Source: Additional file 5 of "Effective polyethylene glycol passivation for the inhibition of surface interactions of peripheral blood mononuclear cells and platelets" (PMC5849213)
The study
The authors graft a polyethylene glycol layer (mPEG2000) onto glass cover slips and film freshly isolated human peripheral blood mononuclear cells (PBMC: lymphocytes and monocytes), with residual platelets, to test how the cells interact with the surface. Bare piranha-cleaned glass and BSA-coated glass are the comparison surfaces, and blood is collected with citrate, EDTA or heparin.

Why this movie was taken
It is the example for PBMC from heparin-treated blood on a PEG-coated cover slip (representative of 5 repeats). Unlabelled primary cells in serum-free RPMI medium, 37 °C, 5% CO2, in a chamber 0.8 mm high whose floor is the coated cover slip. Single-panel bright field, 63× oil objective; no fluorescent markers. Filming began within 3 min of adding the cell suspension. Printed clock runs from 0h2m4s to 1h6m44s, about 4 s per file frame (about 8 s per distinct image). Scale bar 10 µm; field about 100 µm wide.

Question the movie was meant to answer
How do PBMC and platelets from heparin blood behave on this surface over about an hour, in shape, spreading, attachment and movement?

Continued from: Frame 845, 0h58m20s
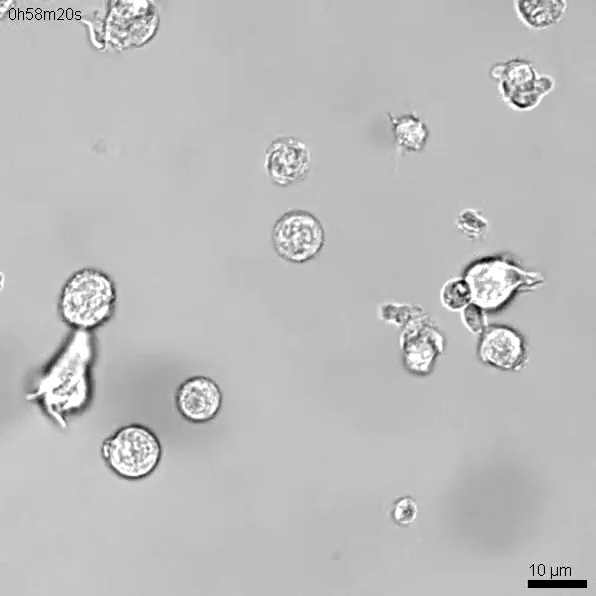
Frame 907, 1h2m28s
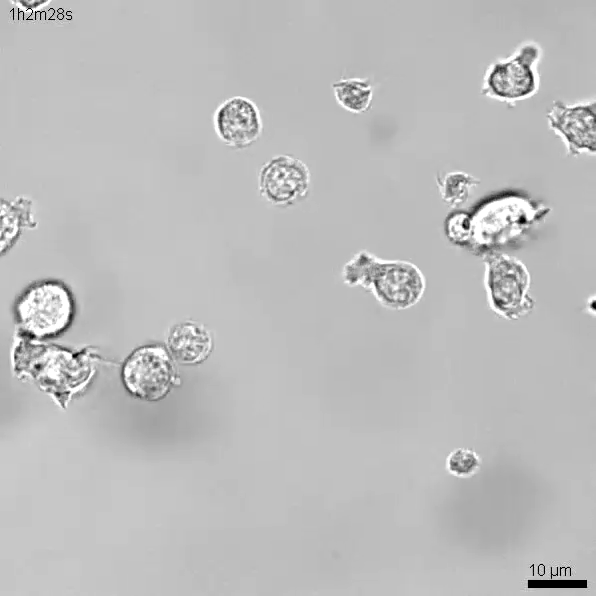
The polarised mononuclear cells can reverse front and rear without anchoring. The formerly lobed cell first points its lobes one way with its knobbed tail on the other side; then, at about 1h2m, its body pours through a waist into the tail within roughly 40 seconds, so the former tail becomes the rounded body, about 5 µm away, and the old front shrinks to a stub. This is flow inside one cell rather than simple turning, and it shows that the tail is the cell's own cytoplasm. The upper-right cell similarly swells a knob at one pole, then shrinks it, while its other end extends a point.

Smooth cells, spiked bodies and protruding cells nearly all drift about 7–13 µm, mostly up the field. Two smooth pairs approach closely; the upper pair nearly touches, then parts, so contact alone still does not bind.

The lower-left cell cycles through lobes, spikes and a spindle, then swings sideways within 40 s, keeping its neck on the partner. Its free end sends out a filopodium-like process about 4 µm long toward a smooth cell, which may touch it.

In the lower-right cluster, the veiled cell fans out, contracts to a spindle, re-forms a tuft, then ends elongated, pointing away from its rounded platelet. The tether repeatedly merges into the partner's tapering end, supporting that cell's uropod as the link.

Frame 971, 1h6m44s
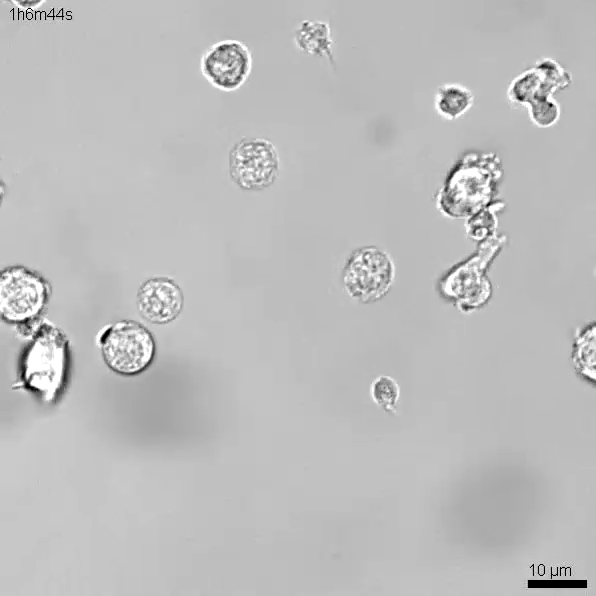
After more than an hour, the mononuclear cells still change shape vigorously without spreading on the PEG, while contacts between cells persist. Smooth cells and spiked bodies drift about 5–18 µm, mostly up and leftward. One smooth cell carries a small body, probably a platelet, that shifts roughly 60–80° around its rim while a smaller second one is lost from view, so the cell probably rolls unanchored.

The formerly lobed cell absorbs the stub left by its reversal within about a minute and stays round, so polarity can be switched off as well as flipped.

The lower-right cluster swings into a chain of veiled cell, rounded platelet, link and partner, as tension between unanchored cells could produce. The link looks at times like a separate oval body, at others like the partner's stalk; a uropod with a constricted neck would show both.

The lower-left cell's fine process withdraws without a lasting bond. It elongates to about 18 µm, then contracts, still joined to its partner. P-selectin binding to PSGL-1 needs calcium, and citrate lowers resting platelet-leukocyte binding until calcium is restored, as shown in mouse blood [PMC12439260]; RPMI restores calcium here. Tailed cells and cells carrying small bodies also appear in the companion movies of citrate and EDTA blood on PEG, so these contacts cannot be credited to heparin.

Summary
Blood mononuclear cells spread when receptors, often integrins, grip a surface and actin pushes the membrane outward. Here the cells protrude, polarise and probably move without lasting grip, most likely because hydrated PEG and serum-free medium offer few ligands. Cells settle by about 8 minutes, compact and drifting. From about 6 minutes a large cell carries a probable platelet, and a smooth cell catches another at about 12 minutes; by 21 minutes platelets appear to link these two cells, which part by a few micrometres and rejoin. From about 12 minutes some cells, probably lymphocytes, show ruffles at one end and a knobbed stalk, a uropod, at the other. From about 24 minutes veiled and spiked cells, possibly monocytes, extend and contract within tens of seconds to minutes, consistent with actin assembly and myosin contraction. In the lower-right cluster a tether, probably the partner's uropod holding a platelet, is drawn out from about 38 minutes and still joins the cells at the end; the lower-left pair also stays joined while one member reshapes. One cell twice pours its body into its own tail, at about 49 minutes and 1h2m. At 1h6m44s many cells remain round, others still reshape, and none has spread.

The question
The movie clearly shows no lasting flattening or spreading: cells are compact at 0h2m4s, and by 1h6m44s they are round, lobed or elongated but never flat. Firm attachment also looks absent, since round cells, spiked bodies and clusters keep drifting (0h7m40s to 1h6m44s), though brief contacts cannot be excluded. The companion EDTA movie on bare glass is the contrast: cells there flatten into discs about 20 µm wide and hold their places. Citrate and EDTA cells on PEG drift and stay unspread as these do, and also include tailed and veiled cells, so the non-spreading follows the coating rather than the anticoagulant. Movement is not all passive. The first tailed cell moves about 46 µm relative to the round cells in 25 minutes (28 to 53 minutes), mostly across their drift; over ten minutes it typically gains 20 µm on them, against 7.5 µm for one round cell relative to the others, with its tail at the rear about four times in five. Whether it swims or gains brief traction, the movie cannot tell. Probable platelets stay unspread and bind cells rather than the coating (0h32m4s, 0h47m8s).

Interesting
1. Polarised cells travel with a uropod behind them on a coating that gives no lasting hold, the first tailed cell at about 1.8 µm per minute relative to round cells. Human T cells can swim by rearward flow of cortical actin [PMC12148041], which may be happening here. I am fairly confident that the movement is active for the first cell, less so for the formerly lobed cell (about 9 µm against its neighbours near 0h58m), and unsure of the mechanism. Tracer beads, interference reflection imaging, blebbistatin and an Arp2/3 inhibitor would separate flow, grip and cortical drive.

2. A cell reverses front and rear by squeezing its contents through a waist into its tail, within about a minute, at 49 minutes and 1h2m. I am confident of the shape change; myosin contraction as its cause is a guess. Labelling myosin and ezrin would show whether the contractile rear switches ends before the flow.

3. Joined cells often protrude away from their contact (lower-left cell at 50–56 minutes, lower-right pair at 56 minutes), and the links look like uropods, which in T cells concentrate the adhesion receptor PSGL-1 [PMC3619129]. The contact may polarise the cortex, an existing uropod may do the binding, or tension may align the cells. CD41 and membrane labels would tell platelet from uropod, and blocking P-selectin or PSGL-1, or chelating calcium, would test the bond.

